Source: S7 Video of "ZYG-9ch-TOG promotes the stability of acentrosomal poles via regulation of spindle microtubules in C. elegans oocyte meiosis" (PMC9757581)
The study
C. elegans oocytes build meiotic spindles without centrosomes. The authors use an auxin-inducible degron to remove the microtubule-associated protein ZYG-9 from spindles that have already formed, and examine the spindle and its poles.

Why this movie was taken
It shows one oocyte arrested in Metaphase I by emb-30(RNAi), dissected into medium with 100 µM auxin to degrade degron-tagged ZYG-9 and filmed immediately. It expresses GFP::ASPM-1 (marks spindle poles), mCherry::tubulin (microtubules) and degron::GFP::ZYG-9. Left panel: merge, GFP green and tubulin magenta. Right panel: the GFP channel alone in grey, labelled ASPM-1 by the authors; GFP::ZYG-9 can also add signal in this channel. Each frame is a maximum projection of 15 confocal planes 1 µm apart, so apparent shape also depends on spindle orientation. One frame every 30 s; printed clock (min:sec) runs from 00:00 to 10:00. Scale bar 5 µm.

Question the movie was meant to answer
What happens, if anything, to the ASPM-1 signal and the spindle microtubules over time after the oocyte is placed in auxin?

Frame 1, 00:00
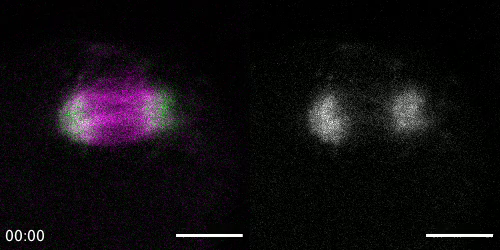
This *C. elegans* oocyte is holding a finished, bipolar Metaphase I spindle without any centrosomes to anchor its ends. From other work, such spindles form when microtubules assemble near the chromosomes, motors sort their minus ends outward, and proteins including ASPM-1 and dynein gather those ends into poles (PMC8963883). ZYG-9 belongs to the XMAP215/ch-TOG family, whose members bind tubulin through TOG domains and typically promote microtubule growth; in worm oocytes, however, losing ZYG-9 raises microtubule levels and makes poles split (PMC9851561), so its loss need not look like microtubule loss. Depleting EMB-30, a subunit of the anaphase-promoting complex, blocks anaphase, so later changes should not simply reflect normal meiotic progression. Auxin should now send degron-tagged ZYG-9 to the proteasome, testing whether an established spindle still needs it to keep its poles together.

At time zero, the spindle is about 9 µm long, with dense microtubules spanning the middle and tapering only modestly into two broad, opposing poles. ASPM-1 forms a single compact cap at each end, with little signal between them, so the minus ends are probably well focused into two groups. GFP::ZYG-9 may contribute to these caps, so early dimming alone could reflect its degradation; splitting or displacement of the caps would be stronger evidence of pole failure. The chromosomes are unlabelled, so their alignment cannot be judged.

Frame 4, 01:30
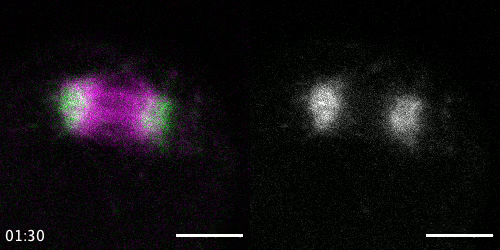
The spindle is still holding together as a bipolar structure 90 seconds after the oocyte entered auxin. ASPM-1 stays in two separate caps whose centres remain about 6 µm apart, and microtubules still bridge them, so the balance between minus-end gathering and outward sorting appears intact. The whole spindle turns by roughly 15 degrees, with both poles moving together, which fits rotation or drift in the oocyte rather than a pole coming apart.

The caps change outline slightly from one time point to the next without a lasting split. Microtubules are not being lost: tubulin between the poles ends close to its starting level, and tubulin at the poles is slightly stronger.

The GFP signal at the caps has risen by about a quarter rather than fallen. Tubulin rises a little too, so part of this may come from the spindle's depth or angle. Probably auxin is still entering and much ZYG-9 remains, though GFP::ASPM-1 would hide its loss at the poles, so this lag cannot tell us whether the poles can do without ZYG-9.

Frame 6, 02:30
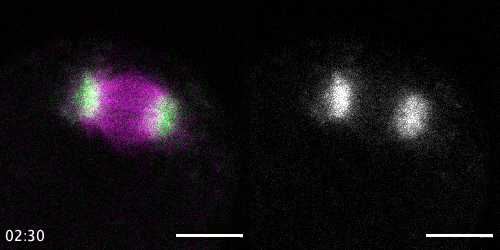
The spindle is still bipolar, but its two poles have begun to move closer together, a possible first sign that its lengthwise force balance is shifting. The two ASPM-1 caps keep their spacing until about 02:00, then draw closer, from roughly 6.1 to 5.5 µm between centres, while the microtubule array widens between them, from a little over 4 to about 5 µm at its middle. The array as a whole has not clearly shortened and is still about 9 µm long. Less outward sliding, or stronger inward pulling on the minus ends, as ZYG-9 falls could do this. Tilting of the spindle out of the imaging plane would also bring the caps closer in projection, though it would not by itself explain the wider middle, so I hold this loosely.

Both poles remain single. One cap has narrowed into a plate across the spindle end, with faint GFP signal lying outside it; this may be pole material starting to spread or simply a changed viewing angle. The caps have brightened, not dimmed, so ZYG-9 loss cannot be read from them. Mid-spindle tubulin is about as strong as at the start.

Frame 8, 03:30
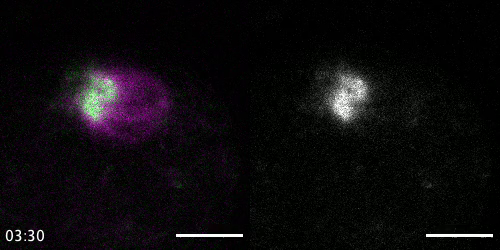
The spindle's poles keep approaching each other, and one of them loses its compact shape. At 03:00 both ASPM-1 caps are still present but only about 4.9 µm apart, and one has spread from a plate into a broad, uneven patch, so its earlier narrowing was transient. By 03:30 that pole has two joined lobes, less than 2 µm apart. Probably its minus ends are no longer held in one focus, though a pole turning to face the viewer could also look lobed.

At 03:30 the opposite cap has almost vanished, and tubulin dims across the spindle, leaving a faint, rounded outline beyond the surviving pole. Total spindle tubulin and total GFP each fall by nearly half in a single 30-second step, while the cytoplasm does not dim and the surviving pole stays bright. That pattern fits part of the spindle swinging out of the imaged depth better than ASPM-1 dispersal or microtubule loss, either of which would be very fast. Uniform bleaching or uniform ZYG-9 loss cannot explain it. So the missing cap is not good evidence that bipolarity has been lost.

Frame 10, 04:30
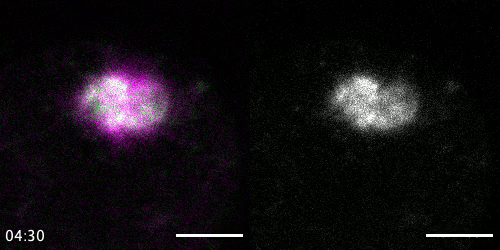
The spindle still has both poles, but they are now crowded together and no longer compact. At 04:00, ASPM-1 reappears opposite the bright pole as a dim, narrow arc about 4 µm from it, and by 04:30 tubulin is strong throughout the array, at its level before the dimming. That joint recovery confirms a temporary shift in depth, with the microtubules still present.

The pole organisation nevertheless looks abnormal. The bright pole's two lobes merge into one broad mass at 04:00, then by 04:30 ASPM-1 forms several uneven patches joined along one side of the spindle, with little clear gap between the ends. Probably, minus ends are escaping their foci and carrying ASPM-1 into the array as ZYG-9 falls. A spindle tilting toward end-on would also overlap its poles in projection, and a pole seen face-on can look patchy. Separate foci persisting through further rotation would support true fragmentation. GFP at the spindle remains strong, so ZYG-9 loss itself is still unreadable there.

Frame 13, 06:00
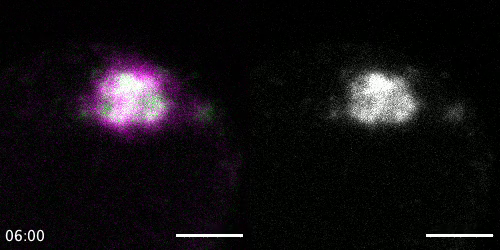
The spindle is still changing its pole organisation, and its ASPM-1 no longer settles into two compact caps. At 05:00 one bright focus sits beside dimmer patches. By 05:30 the signal has resolved into two elongated, uneven masses with a cleft between them, so the crowding at 04:30 was at least partly projection and some bipolarity remained. Their centres are about 3 µm apart, half the starting spacing. By 06:00 they have merged in projection into one mass with a bright focus and at least two other lobes.

Tubulin remains strong. It is densest where ASPM-1 is densest, with a dimmer fringe around it, so the microtubules have not collapsed along with pole order. Probably, minus ends are less well gathered as ZYG-9 falls, though a near end-on view could also stack the poles inside a tubulin fringe. Repeated patchiness at changing angles modestly favours real fragmentation, but an intact pole seen face-on can also look lobed.

Faint GFP spots also lie beyond the spindle, with weak tubulin at the two brightest. From other work, small mobile ectopic poles appear near the spindle when ZYG-9 is inactivated at metaphase (PMC9851561), and these spots could be similar, but ASPM-1 and ZYG-9 cannot be distinguished there.

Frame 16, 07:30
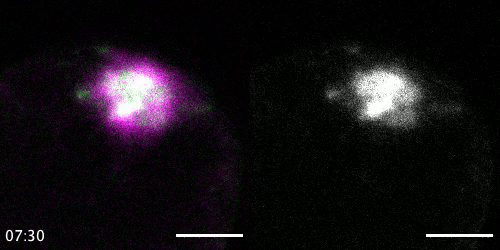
The spindle now carries at least three ASPM-1 concentrations inside one microtubule mass, which fits poles that are fragmenting. At 06:30 a bright wedge dominates, with smaller patches around it. By 07:00 a second patch strengthens across the array, and by 07:30 two intense, partly joined foci lie only about 2 µm apart beside a dimmer third lobe. Two intact poles seen near end-on could account for the bright pair, but less easily for the lobe that persists across these time points, unless it is the uneven edge of one broad pole.

Tubulin extends around the foci on all sides and has strengthened as a whole since 06:00, so microtubules persist while their arrangement is disordered. From other work, oocytes lacking ZYG-9 tend to gain microtubules (PMC9851561). ASPM-1 signal brightens alongside tubulin, so the focal brightening could be reclustering, overlap in projection or a shallower spindle. Probably, minus ends still cluster locally, perhaps through dynein and ASPM-1, but no longer gather into two stable poles.

A small GFP spot beside the spindle is clearer at 07:30, with weak tubulin, while the one on the opposite side fades, so these spots are not a stable extra pole. GFP at the spindle still cannot report ZYG-9 loss.

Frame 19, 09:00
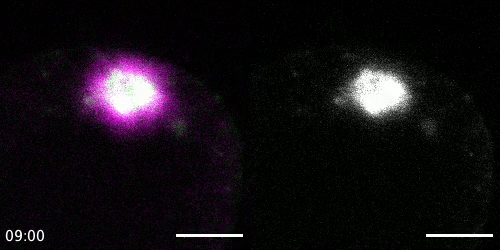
The spindle's ASPM-1 signal has become one dense mass without separable poles and stays that way through 09:00. Between 07:30 and 08:00 the dim third lobe disappears as a separate feature and the faint surround shrinks, leaving a bright body roughly 3.5–4 µm across. The bright part itself does not contract; more of it becomes intense, and it only changes outline afterward, beside a dimmer region. Its brightest part is saturated, so two close foci inside it could not be told apart.

Tubulin is strongest within the mass and forms a dimmer fringe around it, so microtubules persist without two distinguishable poles. Probably, minus ends are still being clustered, perhaps by dynein and ASPM-1, but outward separation no longer balances that pull. A bipolar spindle seen end-on would also stack its poles in one place, and remains possible.

Faint GFP spots around the spindle come and go without becoming new poles. The intense spindle GFP probably reflects concentrated or overlapping ASPM-1. In the cytoplasm, by contrast, GFP has dropped to about half its starting level, further than tubulin there, which is probably the first sign of ZYG-9 degradation in this movie, though bleaching or a change in depth could contribute.

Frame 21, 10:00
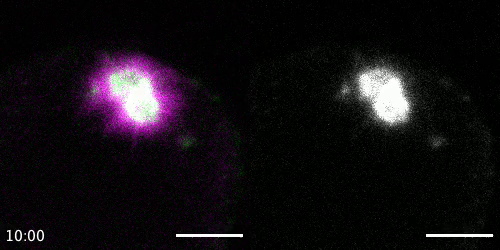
The spindle's ASPM-1 mass is changing shape again, so it had not settled into one round pole. By 09:30 a dimmer region has opened beside the bright wedge, and by 10:00 the mass has lengthened and narrowed into two joined, unequal lobes roughly 2–2.5 µm apart, the dimmer one brightest along its outer edge. Its overall area hardly changes, so this is rearrangement or turning rather than dispersal. Probably, minus ends are still clustering locally but are not held in two compact, well-separated poles. A spindle tilting back from end-on could also separate overlapping poles, though the spacing stays far below the original 6 µm.

Tubulin is still densest with the lobes and extends around them, with faint projections beyond the mass, so microtubules outlast pole order. A small GFP spot on one side persists, slightly farther from the spindle, without gaining an obvious array, while another lies in the tubulin fringe on the opposite side.

Over ten minutes in auxin, ASPM-1 goes from two caps to a crowded, shifting mass while microtubules persist. This fits a need for ZYG-9 in maintaining poles, but the spindle's changing angle and the lack of a separate ZYG-9 readout mean this movie alone cannot prove it.

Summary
The oocyte begins with a centrosome-free, bipolar Metaphase I spindle about 9 µm long. ASPM-1 caps both ends, where minus ends are probably gathered. From other work, such poles depend on motor-driven sorting and on minus-end clustering by dynein and ASPM-1 (PMC8963883). ZYG-9 belongs to a family of growth promoters, yet its loss in worm oocytes raises microtubule levels and makes poles split (PMC9851561).

The two caps hold about 6 µm apart until 02:00, then approach: 5.5 µm at 02:30, 4.9 at 03:00, about 4 at 04:00 and 3 at 05:30. One pole broadens at 03:00. The other fades at 03:30 together with nearly half the spindle's tubulin, and both return by 04:30, so this was a depth shift. From 04:30, ASPM-1 becomes patchy and crowded, resolving briefly into two close masses at 05:30 and several unequal foci at 06:00–07:30. It forms one bright mass at 08:00–09:00, then lengthens into two joined lobes by 10:00. Tubulin stays strong and even rises, so microtubules outlast the original pole arrangement. Clustering probably continues locally without holding two poles apart, although rotation toward end-on view contributes an uncertain share.

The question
The movie answers this partly. After auxin, ASPM-1 goes from two separate caps (00:00–02:30) to patchy, overlapping signal (04:30), several foci (07:30) and a bright mass with two joined lobes (10:00). It never regains the original spacing. Microtubules persist, densest where ASPM-1 is densest, with a dimmer fringe around it instead of a clear span between two poles.

This supports pole disruption, and changing patchiness modestly favours fragmentation over rotation alone. Stable multipolarity is not shown, because the third lobe is lost by 08:00. The study's other movies help. Without auxin, an ASPM-1 spindle keeps two caps 7–9 µm apart for ten minutes; with auxin, a second spindle draws its poles from about 7 to 3 µm. But an auxin-free spindle also turned end-on for minutes and came back unchanged, so rotation alone can hide poles. ZYG-9 is not separately visible here. Cytoplasmic GFP falls to about half or less, further than tubulin there, and stays level in the auxin-free ASPM-1 movie, which fits degradation. In another auxin movie, where ZYG-9 is the only GFP marker, its spindle signal halves in about 3 minutes. One projected oocyte still cannot prove that ZYG-9 loss caused the change.

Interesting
1. Spindle GFP rises by more than half by 07:30 and stays high, although degron::GFP::ZYG-9 should be falling. Spindle tubulin rises by about 40% over the same time, so ASPM-1-specific recruitment is not shown. Microtubules and minus ends may both be accumulating or packing together, or the spindle may be shallower; saturation hides the true peak. Confidence in the brightening is high, in recruitment low. Test with unsaturated, summed 3D intensity and differently coloured ASPM-1 and ZYG-9.

2. ASPM-1 and tubulin come to coincide. ASPM-1 starts as caps at the two ends of a long tubulin array and ends within its densest part, with a fringe of dimmer tubulin outside. Minus ends may have gathered centrally with plus ends outward; klp-18(RNAi) monopoles in this study also show ASPM-1 inside a tubulin fringe. An end-on bipolar spindle could look similar. Confidence is low to moderate. Test with isotropic 3D imaging, labelled chromosomes and plus-end tracking.

3. Small GFP spots appear outside the spindle, clearly at 07:30 and 10:00, with only weak tubulin. After ZYG-9 inactivation at metaphase, other work saw small, mobile ectopic poles near the spindle, which often fused with it and were absent from controls (PMC9851561). These spots could be the same, shed pole material or unrelated cytoplasmic assemblies. Confidence in their presence is high, in their origin low. Test with fast two-colour tracking, alongside auxin-free controls and dynein inhibition.

